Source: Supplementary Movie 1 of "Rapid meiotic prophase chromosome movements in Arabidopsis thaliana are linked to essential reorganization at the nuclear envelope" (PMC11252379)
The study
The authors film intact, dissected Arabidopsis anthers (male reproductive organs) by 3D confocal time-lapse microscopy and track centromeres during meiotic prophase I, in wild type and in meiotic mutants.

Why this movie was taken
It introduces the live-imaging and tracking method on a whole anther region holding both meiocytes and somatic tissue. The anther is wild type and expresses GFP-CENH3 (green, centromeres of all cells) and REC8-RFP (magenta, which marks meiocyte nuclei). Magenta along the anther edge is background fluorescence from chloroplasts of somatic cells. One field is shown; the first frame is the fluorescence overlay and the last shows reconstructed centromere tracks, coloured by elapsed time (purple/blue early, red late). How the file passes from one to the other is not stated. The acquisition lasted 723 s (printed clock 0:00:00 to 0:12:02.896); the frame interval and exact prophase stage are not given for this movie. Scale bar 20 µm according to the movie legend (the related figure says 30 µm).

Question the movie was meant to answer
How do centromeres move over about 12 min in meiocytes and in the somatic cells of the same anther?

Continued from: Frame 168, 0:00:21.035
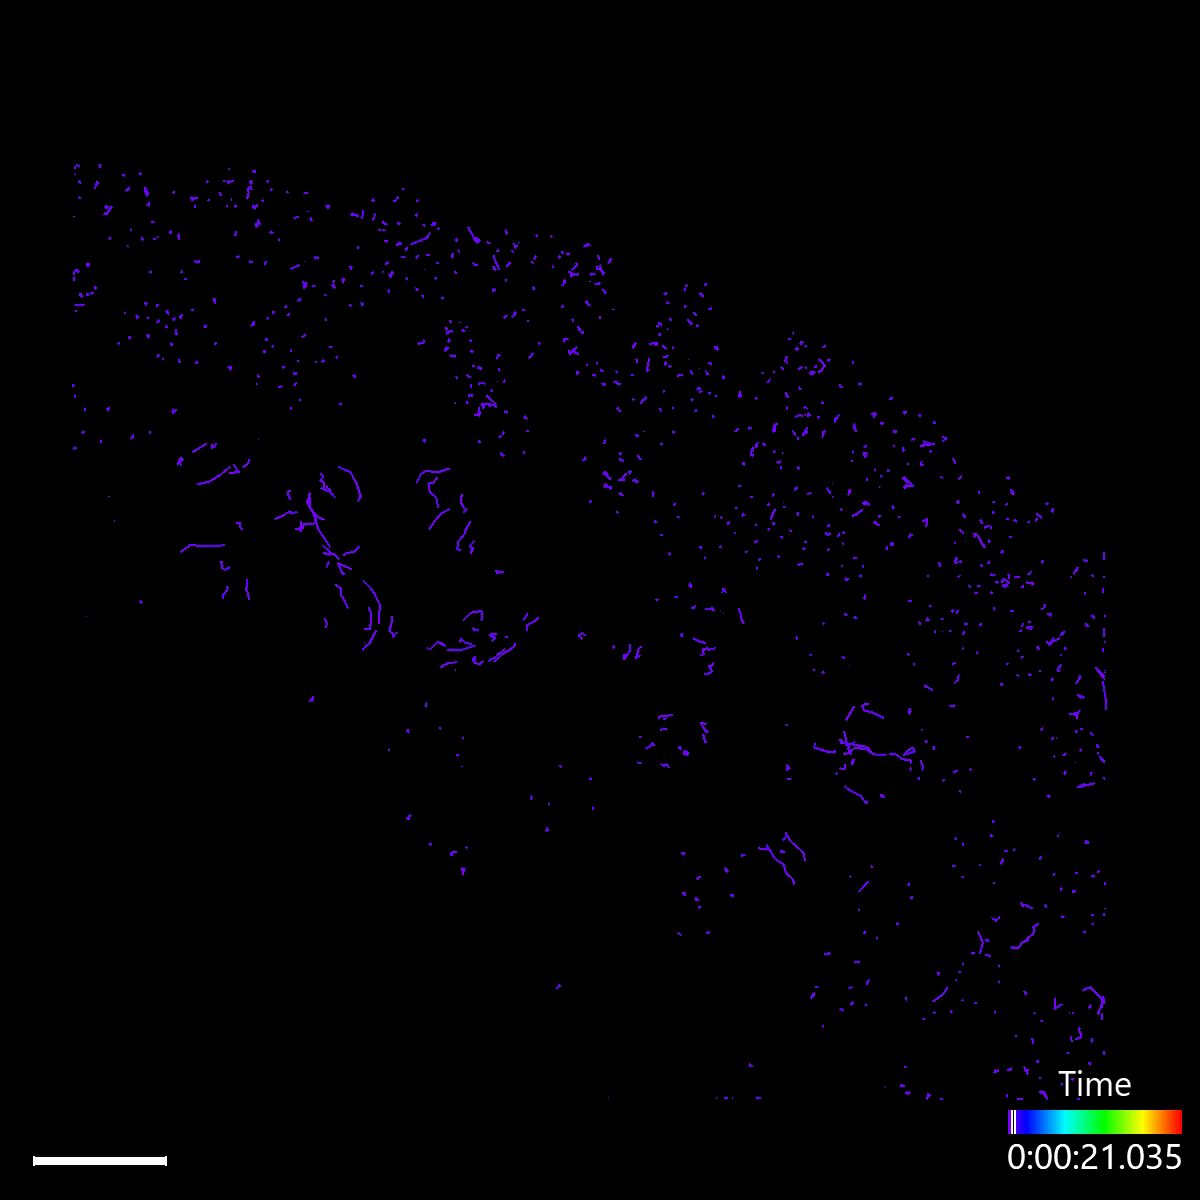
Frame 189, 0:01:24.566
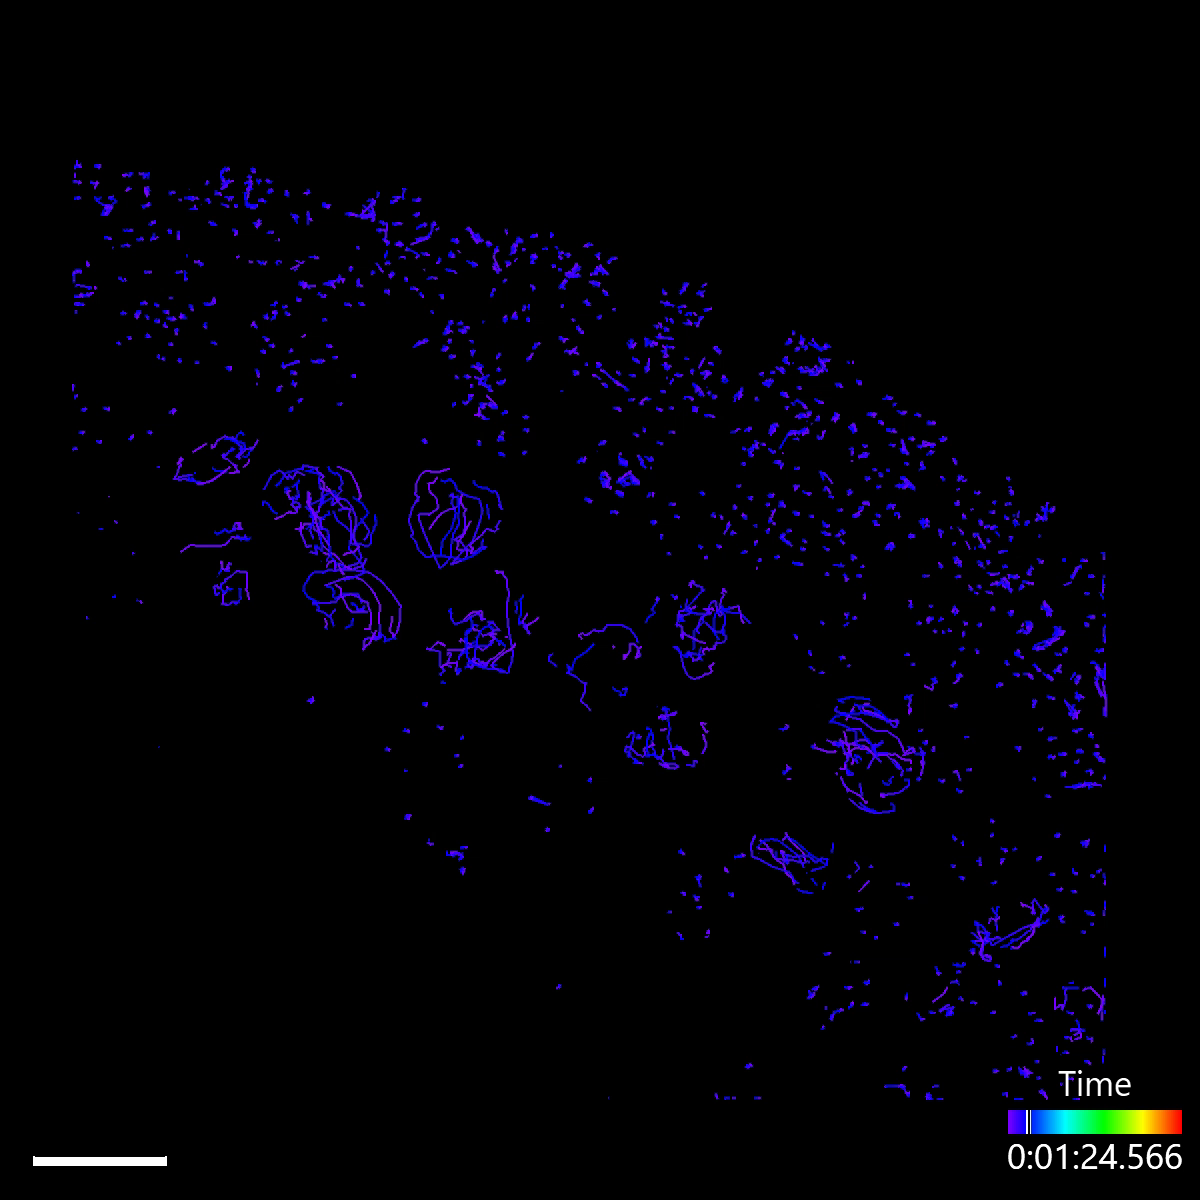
The meiocytes now sweep their centromeres around most of the nuclear rim, so the partial turns seen earlier continue. In the lower of the two neighbouring nuclei near the outer end of the group, several CENH3 foci trace nested arcs in the same sense, advancing from one flank over the top to the other within about a minute. Foci moving together this way fit a rolling nucleus better than separate pulls, with force probably applied at the envelope.

The next nucleus inward has paths along both flanks and others crossing its interior, and the nucleus just below it becomes a tangle, so rolling and individual movement probably mix differently in each cell. One path there runs more than a full nuclear width nearly straight in roughly 25 s (about 7 or 14 µm with a 10 or 20 µm bar), either an exceptionally fast run or a linking error.

Wall centromeres, with four times as long to travel, mostly make ticks about an eighth of a meiocyte nucleus across. Their motion is confined, whereas meiocyte centromeres explore much of their nuclei.

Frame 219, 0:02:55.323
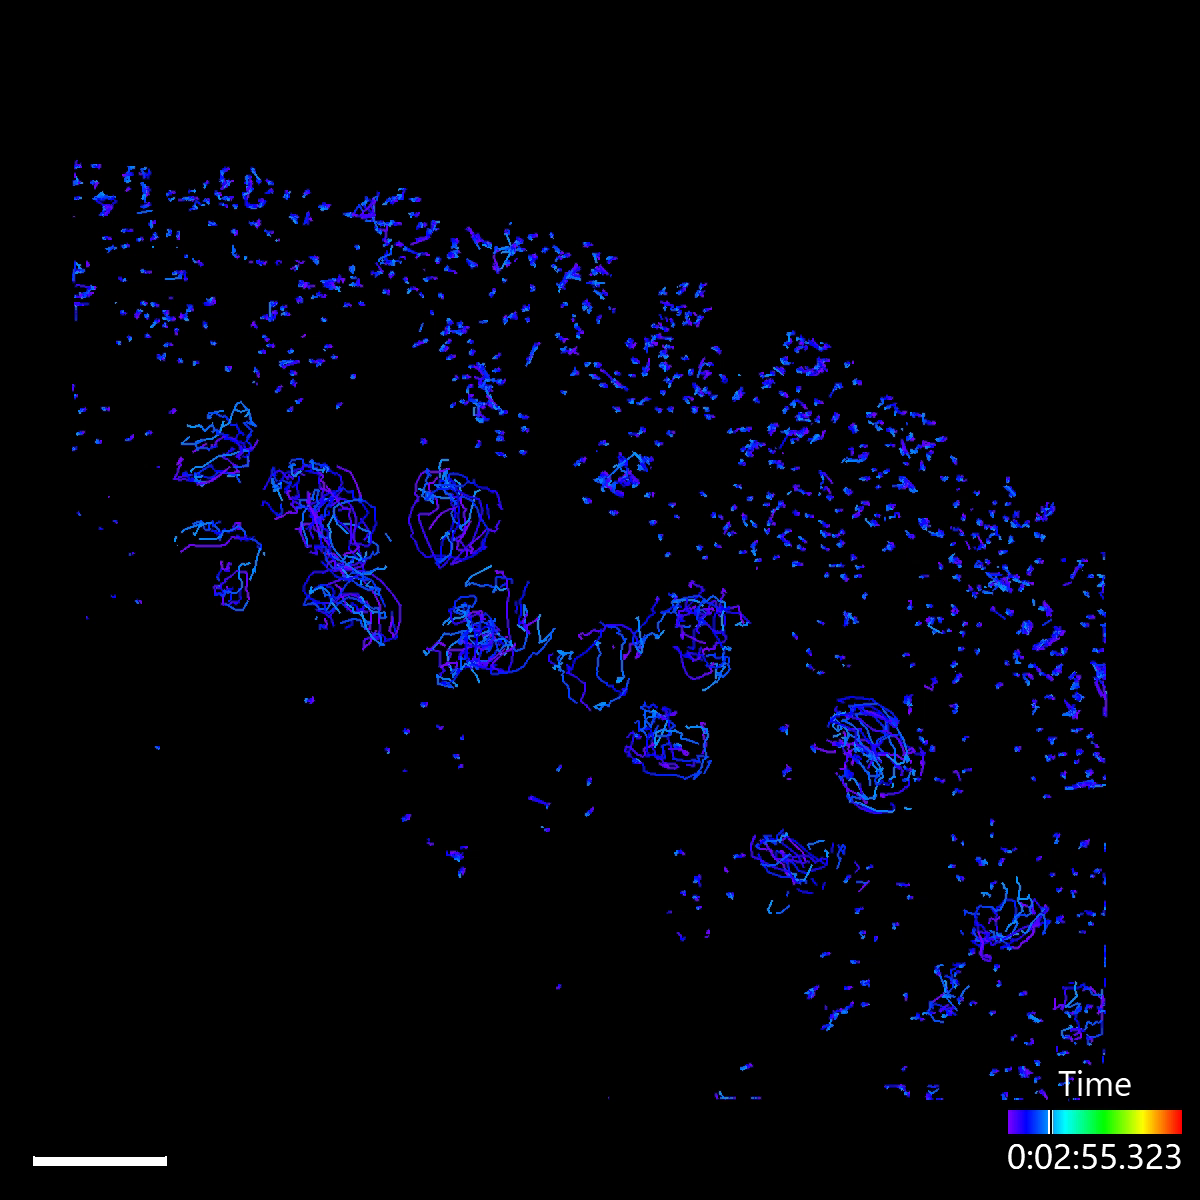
The meiocytes keep their centromeres travelling, but the paths now turn back and cross older ones instead of circling on. In the lower of the two neighbouring nuclei near the outer end of the group, newer CENH3 tracks cut across the nested arcs, so the coherent roll did not continue as one steady turn. Force on the envelope probably changes direction, or individual pulling takes over.

Most paths stay inside outlines already drawn, and in the middle of the group sparse tracks now close into a ring, as expected if centromeres patrol the inner face of the envelope. The uppermost nucleus at the outer end is an exception: its paths extend about a third of a nuclear width farther toward the wall, so it may have shifted, or that part was not sampled before. The small nucleus below the meiocyte beside the side wall gains few tracks, through slower motion or lost tracking.

Most wall centromeres barely widen their ticks in twice the time. That plateau suggests tethered jiggling, whereas meiocyte centromeres seem limited mainly by nuclear size.

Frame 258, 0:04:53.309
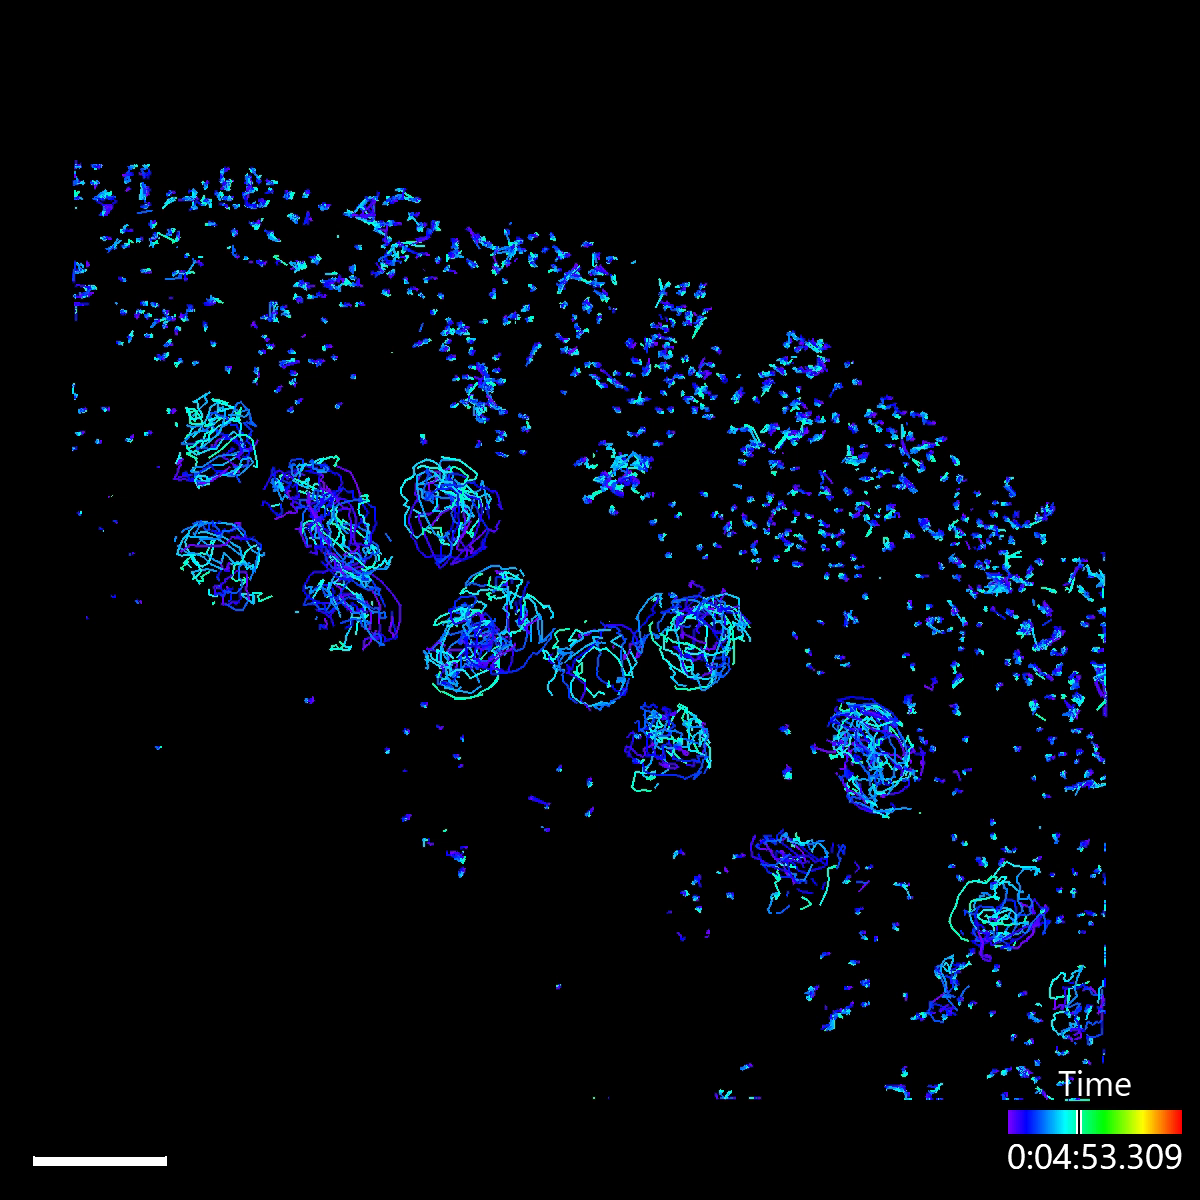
The meiocytes continue moving their centromeres for two more minutes, and many have now explored nearly the whole nuclear outline. In two nuclei at the group's outer end, open arcs fill into rounded cages, and the middle ring gains new circuits along its rim while its interior stays sparse, as expected for centromeres held near the envelope.

In a presumed meiocyte at the far end, beyond the small nucleus, nested loops appear within the interval and the widest, drawn in about the last 40 s, reaches a quarter of a nuclear width outside the earlier outline. Shared curvature suggests rolling, with some nuclear displacement or newly revealed edge. The lower of the two neighbouring outer nuclei adds few paths, so its centromeres have slowed or tracking has lapsed.

The uppermost nucleus fills its old area without advancing, so incomplete sampling explains its earlier extension better than a shift. The small nucleus gains a lower arc, so its lull was temporary or a tracking gap.

Most wall centromeres still make only short ticks; a few longer late segments could be brief movement or linking errors.

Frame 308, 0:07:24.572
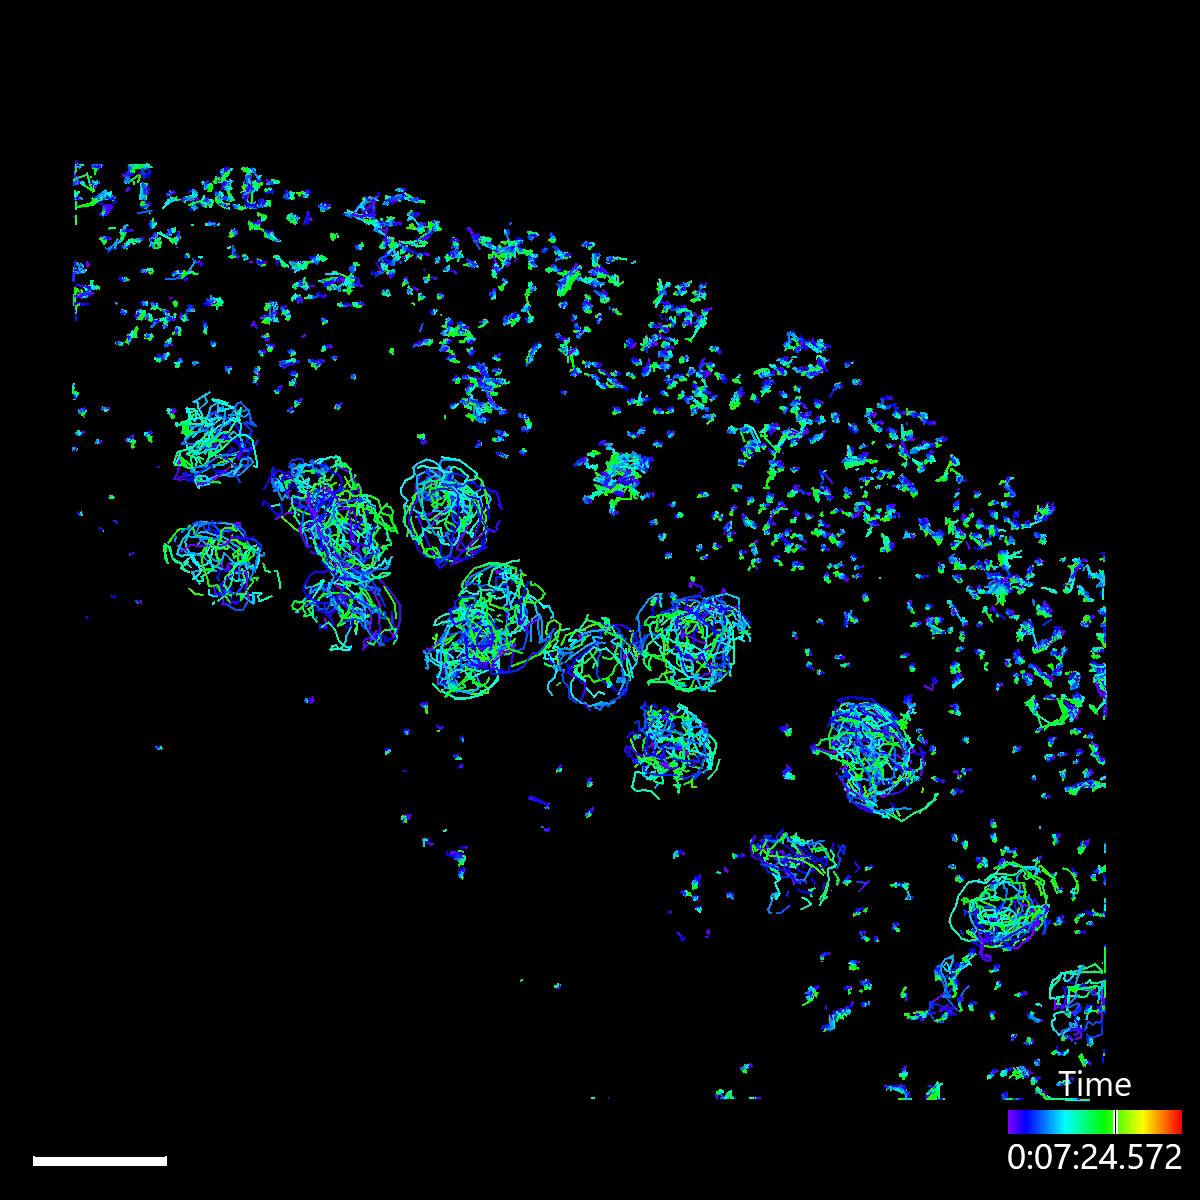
The meiocytes keep stirring their chromosomes for another two and a half minutes, but mostly retrace nuclear territory their centromeres have already visited. CENH3 paths thicken existing cages more than they enlarge them, which supports confinement by the nuclear envelope. The middle ring still has a relatively open centre, as expected for centromeres held near the envelope.

The upper of the two neighbouring outer nuclei is an exception: new paths from about 5:45 build a bulge of roughly a quarter of a nuclear width on its inner flank, so the nucleus may have shifted or that edge was previously unsampled. Its lower neighbour gains paths again, so its quiet spell did not last. Below the meiocyte beside the side wall, one path follows an outer arc for several micrometres at no more than about 0.1 µm/s, much slower than the early runs.

Most somatic centromeres remain local. A few loops and angular paths several micrometres across appear in the wall; with CENH3 dimming, false links between neighbouring foci are more likely than new stirring.

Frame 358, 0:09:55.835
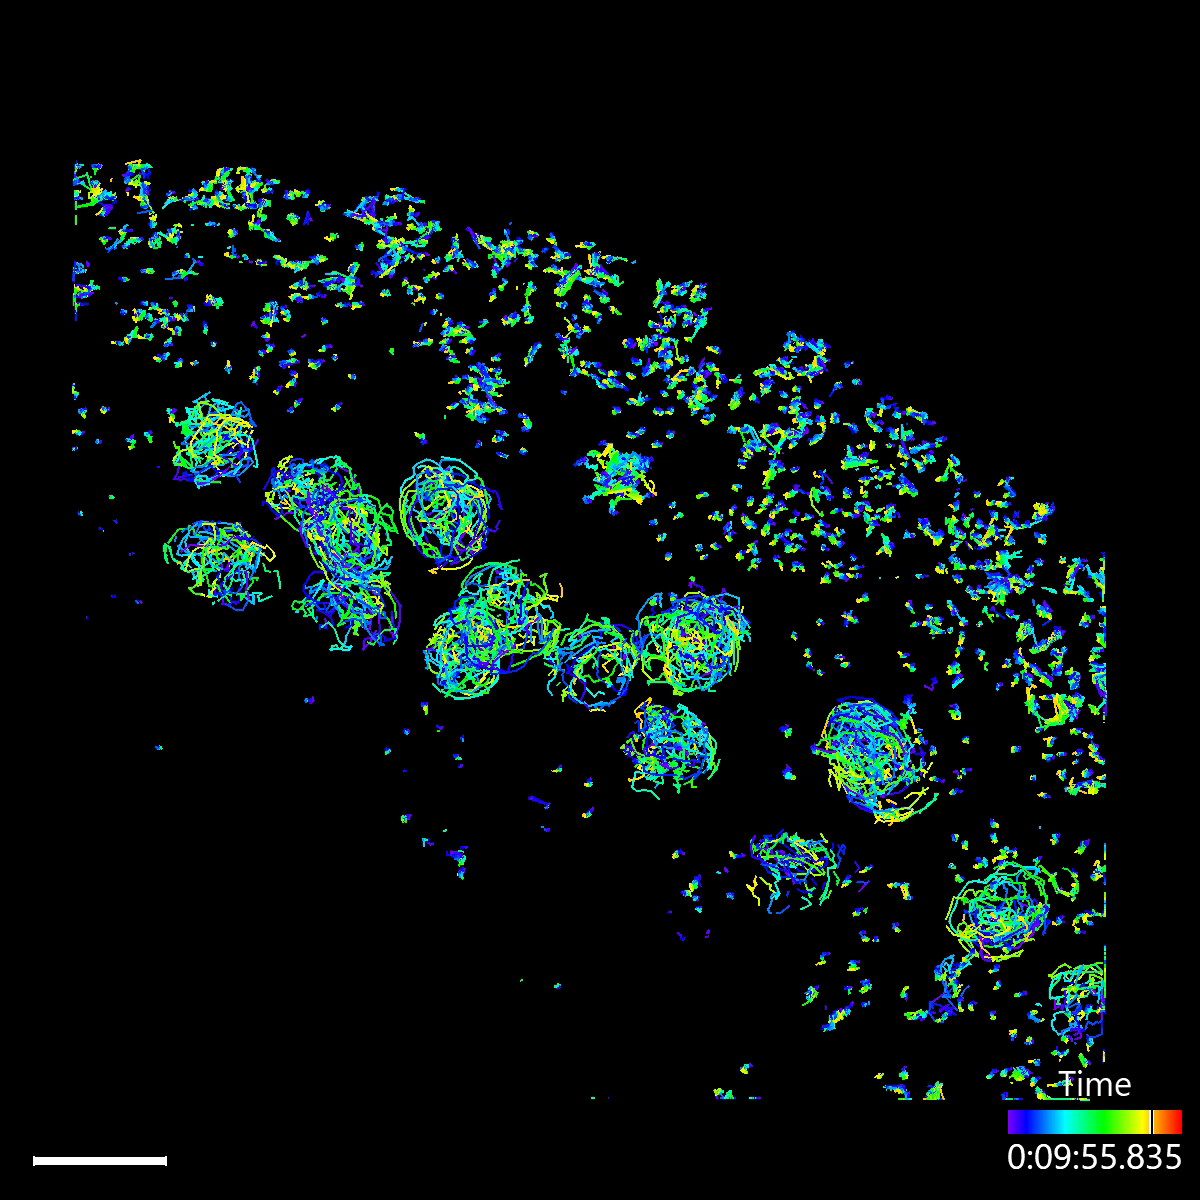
The meiocytes keep moving their centromeres for another two and a half minutes, still mostly within nuclear outlines already visited, so the stirring shows no clear end by about ten minutes. In the meiocyte beside the side wall, new CENH3 paths from about 8:40 gather along the lower flank, and several now share the outer arc that only one path had drawn. That makes the arc a real nuclear edge rather than a stray track, and suggests a small nuclear shift or a temporary crowding of centromeres there. The presumed meiocyte at the far end also adds paths mainly to its lower half, whereas the middle ring gains few. Such unevenness fits separately driven nuclei, but late paths look short and broken as CENH3 dims, so few tracks need not mean slower movement.

Most wall centromeres only add to existing ticks. One looped wall path is retraced, which fits either a genuinely mobile centromere or repeated false links around a ring of foci. A ragged cluster between the wall and the meiocytes spreads slightly; its cell type is uncertain.

